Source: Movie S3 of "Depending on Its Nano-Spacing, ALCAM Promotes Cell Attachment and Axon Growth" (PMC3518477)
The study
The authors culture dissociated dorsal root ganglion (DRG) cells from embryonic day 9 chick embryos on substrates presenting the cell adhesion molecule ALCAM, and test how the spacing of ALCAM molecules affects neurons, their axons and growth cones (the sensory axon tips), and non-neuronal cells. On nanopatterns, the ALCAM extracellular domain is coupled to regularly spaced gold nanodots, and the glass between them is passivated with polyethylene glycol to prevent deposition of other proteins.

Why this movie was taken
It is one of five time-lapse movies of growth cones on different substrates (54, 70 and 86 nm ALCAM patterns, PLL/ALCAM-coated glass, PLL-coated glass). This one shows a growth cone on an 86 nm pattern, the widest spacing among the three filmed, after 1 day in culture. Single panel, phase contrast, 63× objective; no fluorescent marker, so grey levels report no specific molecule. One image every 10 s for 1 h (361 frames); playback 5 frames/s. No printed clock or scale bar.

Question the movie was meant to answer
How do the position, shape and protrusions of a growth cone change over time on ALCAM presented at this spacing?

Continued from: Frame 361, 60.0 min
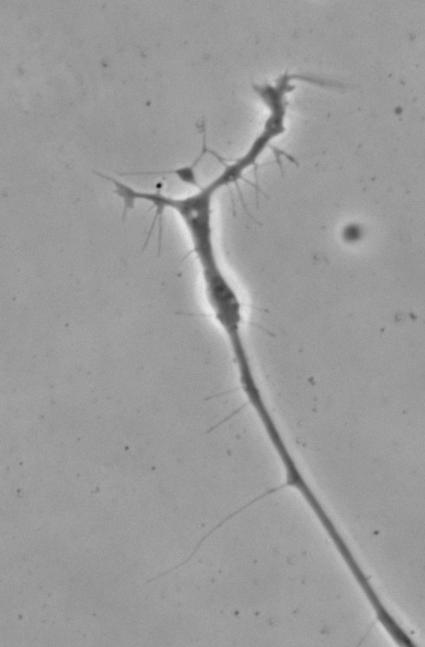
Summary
The growth cone extends filopodia and arms, and those that grip can guide cytoplasm forward while the rest withdraw. On this 86 nm pattern it advanced in bursts: elongating at about 4–9.5 min, spreading at 11–15 min, stalling with a brief forward shift near 24 min, then extending its front at about 30–34 min. From about 34 to 52.5 min the front gained almost no ground despite continual protrusion. Leadership moved repeatedly between left and right arms, and thick arms were often resorbed within a minute or two. A forward-right arm then reached beyond the old front by 54 min, paused, and elongated rapidly at about 57.2–58.3 min before shortening slightly.

Growth cone material consolidated into a narrower shaft, while an axoplasmic swelling moved forward in starts and small swellings later ran rearward. The shaft slid sideways and became straighter, pulling against side filaments whose outer ends often held. Some contacts therefore bore load, although frontal grip was usually brief. Actin assembly and myosin-driven traction probably underlie these changes, but neither was visualized.

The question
The movie answers the descriptive question clearly for this one growth cone. Its position changed by bursts of net advance separated by long stalls (compare 0, 24.7, 39.5, 47.3 and 60 min). Its shape alternated between a narrow tip, a windowed palm (15 min), a many-armed fan (54 min) and a fork (60 min). Its protrusions were mainly filopodia and slender arms with small, transient veils; many swung, blurred, probably because they had lifted, or withdrew. It never collapsed completely.

Whether 86 nm spacing causes this is not answered. In the companion movies the 54 nm cone advanced more steadily, the 70 nm cone stayed broader with many filopodia, and the cones on coated glass carried wider veils. Yet the PLL/ALCAM cone also nearly stalled from about 35 to 52 min, so pauses are not peculiar to sparse ALCAM, and one cone per substrate shows no trend. ALCAM-dependent adhesion was not tested in this movie.

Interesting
1. The rear shaft moved far sideways between 0 and 60 min, often without matching frontal advance. It may be weakly attached and under tension from nearer the cell body. The movement is certain, its cause uncertain. Laser-cutting the shaft or a tether and measuring recoil would test this.

2. The large axoplasmic swelling moved forward, most steadily at 15–18 min and on through the frontal stall to about 42 min, while small swellings ran both forward (33–34 min) and rearward (48–50 and 57–58 min). In chick sensory axons on laminin, microtubules and organelles move forward in bulk at about the rate of elongation (PMC5544698); here the swelling often moved when the tip did not. I am fairly sure of this uncoupling, not of the contents. Mitochondrial, membrane and microtubule markers, with transport inhibition, would test this.

3. The side filament's base moved along the shaft (41.3–44.7 min), while a nearby spike barely moved; its later bend held as an end (57.3 min). Between axons, zippering reflects competition between adhesion and tension (PMC5478281); a filament and its own shaft may behave similarly, with intermediate adhesions. Confidence is moderate. Membrane and actin labels with interference reflection imaging, with and without ALCAM-blocking antibody, would test this.

